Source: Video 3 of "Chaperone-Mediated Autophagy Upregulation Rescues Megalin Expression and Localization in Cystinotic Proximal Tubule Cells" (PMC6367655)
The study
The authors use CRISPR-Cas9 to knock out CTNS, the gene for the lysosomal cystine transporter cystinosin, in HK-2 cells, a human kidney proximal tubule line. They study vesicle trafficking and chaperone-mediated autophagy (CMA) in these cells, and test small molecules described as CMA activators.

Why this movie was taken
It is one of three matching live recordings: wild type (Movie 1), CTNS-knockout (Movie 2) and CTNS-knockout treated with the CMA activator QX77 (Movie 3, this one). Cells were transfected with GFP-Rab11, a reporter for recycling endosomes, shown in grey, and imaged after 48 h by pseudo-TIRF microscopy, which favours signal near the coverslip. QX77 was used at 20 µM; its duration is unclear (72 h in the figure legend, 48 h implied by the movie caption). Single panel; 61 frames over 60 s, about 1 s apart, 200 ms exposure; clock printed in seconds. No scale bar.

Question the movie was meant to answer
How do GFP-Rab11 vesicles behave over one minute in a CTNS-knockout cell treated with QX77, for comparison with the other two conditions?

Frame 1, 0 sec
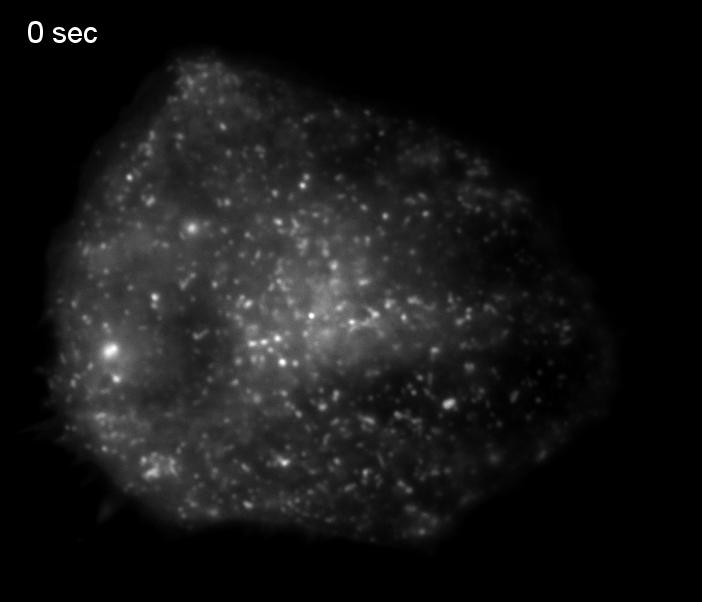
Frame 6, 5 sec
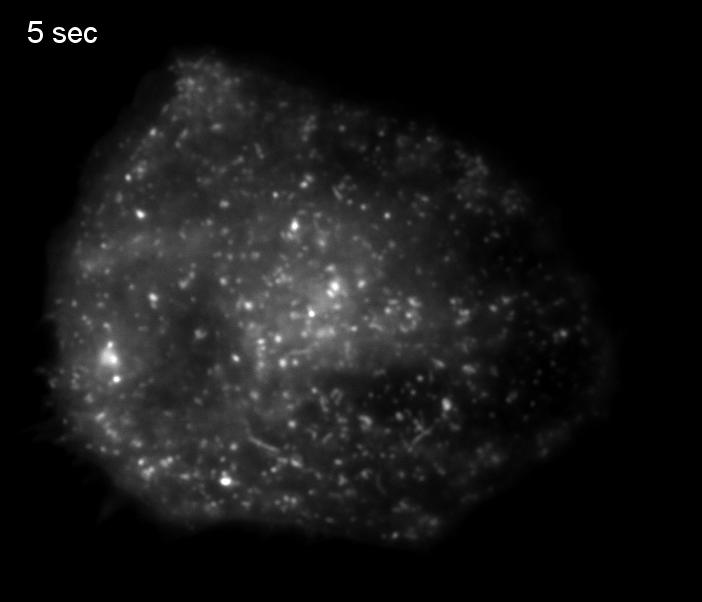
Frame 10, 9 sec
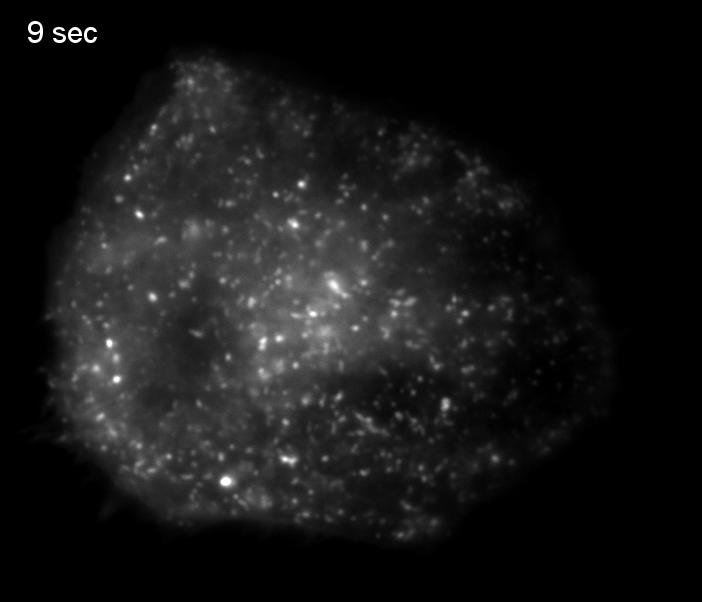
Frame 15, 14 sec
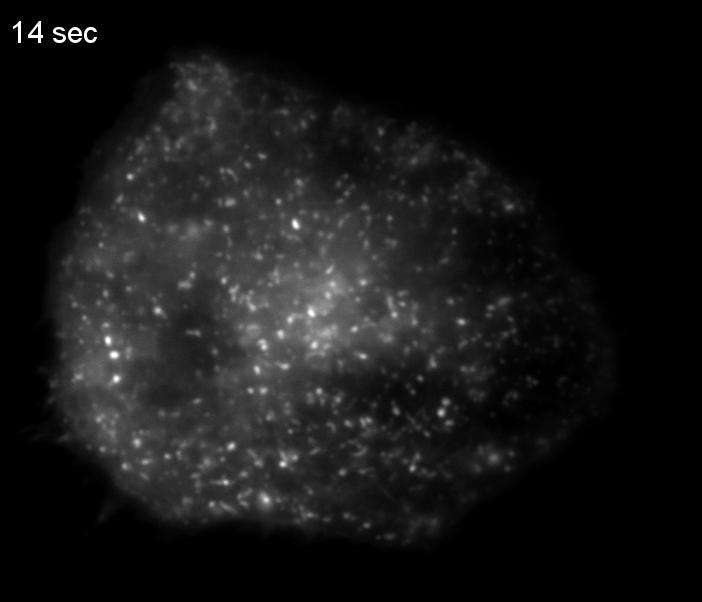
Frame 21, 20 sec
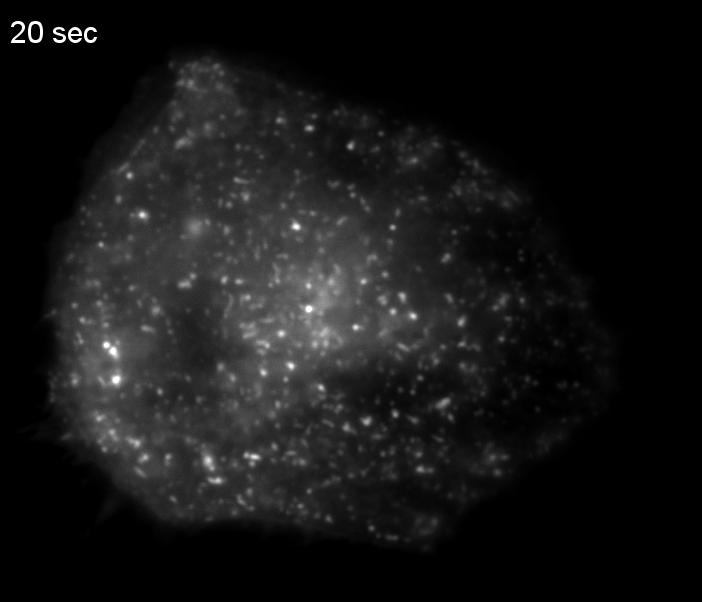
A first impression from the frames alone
One site passes from a bright hazy Rab11 body, to puncta around a dark round area, to a complete Rab11 ring. Seen: a hazy bright body at 0-6 s is gone by 7 s and leaves separate carriers. Bright carriers then border a round Rab11-poor area, clear by about 22-25 s. From about 33 s a ring about three puncta wide lies at nearly the same place, plainest at 53-59 s. The notes treat the haze and the ring as separate events, but their positions nearly coincide. Inference: one large compartment may have been present throughout. It could be rising and tilting in depth, swelling, or gaining Rab11 on its limiting membrane as small carriers dock. In a cystinosin-deficient cell a swollen lysosome or hybrid endosome decorated by Rab11 is a candidate; Rab11 wrapping an autophagic organelle is another. Chance succession at one site is possible.

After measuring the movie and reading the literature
One Rab11 ring, probably separate from earlier flash
In one QX77-treated cystinosin-knockout kidney cell, one dark round spot about 1.2 micrometres across shows a smooth Rab11 outline late in the minute, while the bright hazy Rab11 body seen beside it at the start fades away and is probably, though not certainly, a separate event.

The question was whether one site passes from a bright haze, to puncta around a void, to a Rab11 ring. All three appearances are there, in 1 site of 1 cell, in 1 of 3 movies. Whether they are one compartment cannot be decided: that needs 3D imaging and a second marker, which this movie lacks. The test for growing Rab11 on the rim was run and went against it: rim brightness and contrast do not rise. Nor does the ring swell.

The movie is steady, with about 4% intensity change and little drift. From about frame 34 a thin ring, roughly 1.0-1.3 µm across by the Fig 4A bar, is visible by eye, partly hidden in frames 42-51. Its outline is smoother than the early circle of puncta, but not in every frame: the sector variation is 2-10% in frames 33-39 and 54-60, and 12-23% in between. Among 142-173 dark spots in the cell, the site ranks first for evenness in 3 of 8 late windows, then 2nd, 5th, 7th, 12th and 59th. Before frame 17 it ranks 36th-51st, no better than an ordinary gap. Other places in this and the control movies sometimes score as high, so recognition of the ring rests partly on the eye.

A dark disc can be followed back to about frame 9, but along a path I anchored by hand; an unaided tracker lost it after frame 46. Continuity from disc to ring is therefore likely, not proven. The centre brightens as the ring appears, which suits a move in depth at least as well as recruitment. A tubule and bright carriers lie along the ring's left side; contact in depth and fusion are untested.

The early haze brightens in frames 2-4 and is gone by frames 8-9. When it clears, the void is 11-15 px away. The two coincide only late, after the disc has drifted. Because that gap is under one ring diameter, a shared compartment remains possible, about 20%. A separate body leaving focus, dispersing or fusing is likelier.

No convincing ring was found in 2 of 2 control movies, but with one cell each this says nothing of cystinosin or QX77. The paper measures vesicle speed and Rab11 amount; its text passages and Figs 3 and 4 do not report the ring. The nearest opened work shows live GFP-Rab11 contacting rims of enlarged endosomes in HeLa cells. What remains is one unidentified example of a known kind of structure.

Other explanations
1) One compartment throughout, including the haze (reader's inference): about 20%. For: haze and late ring coincide (0.7 px at f56). Against: when the haze clears, the void lies 11-15 px (0.7-1 µm) away and no void is seen in f1-7. The offset is less than one ring diameter (about 16-20 px), so the reader's refutation limit is not reached.
2) Ring unrelated to the early dark gap (succession at one site): about 15%. For: f8-16 ring score is ordinary and the path is anchored by hand.
3) Ring itself a chance arrangement of puncta or background: about 8%. For: equal scores elsewhere. Against: smooth, long-lived outline by eye.
4) Defocus ring or compression artefact: about 2% for the ring; whole-frame drift is small, but no focus control exists.
Swelling, and recruitment as rising rim signal, are not supported. The haze could be vesicle fusion with the plasma membrane or axial exit; brightening then loss fits either, and no spreading wave was measured. A neighbouring spot at (97,368) also became diffuse at f11-13.

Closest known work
Nearest: PMC8635980 (opened in passages): in HeLa cells with nigericin-enlarged endosomes, live GFP-Rab11 repeatedly contacts the rim of single large maturing endosomes. Same: Rab11 on or at the rim of a large endosome, live. Different: drug-enlarged, HeLa, Rab5/Rab7 co-markers. Left as new: only one unidentified example of a smooth Rab11 ring in a cystinosin-knockout, QX77-treated cell.
PMC4374958 (opened in passages): LAMP1 vesicles 35% larger in cystinotic ciPTEC, clustering in CTNS-knockdown HK-2; no Rab11 ring in returned passages.
PMC4328646 (opened in passages): LAMP2A in Rab11a vesicles of Ctns-/- fibroblasts, immunofluorescence.
PMC4571095 (opened in passages): TIRF of TfnR-EGFP vesicle fusion; bears on the early flash only.
PMC9124743 (opened in passages): Rab11 in vesicular and vacuolar structures of infected Vero cells.
PMC8325962 (opened in passages): recycling tubules on macropinosomes; no Rab11 in returned passages.
PMC9359993 (not opened, abstract only): Rab5 vesicles kiss-and-run with sorting endosomes, cargo passing to Rab11 compartments.

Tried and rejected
Void-contrast ring filters ranked the visible ring only 47th-138th, because gaps between puncta score higher. Normalised ring correlation on single frames did not single it out and its run was cut short in the KO movie. A free path tracker slid off the ring after f46 to a dark gap near y 377, and the unconstrained fit did the same; both count against objective continuity. Two-Gaussian halo widths were degenerate. Checks gave no usable result. Sector completeness (12 of 12) was also reached in f9-21 around separate puncta, so alone it is not evidence for a ring. Not done: correlating rim signal with loss of individual puncta.

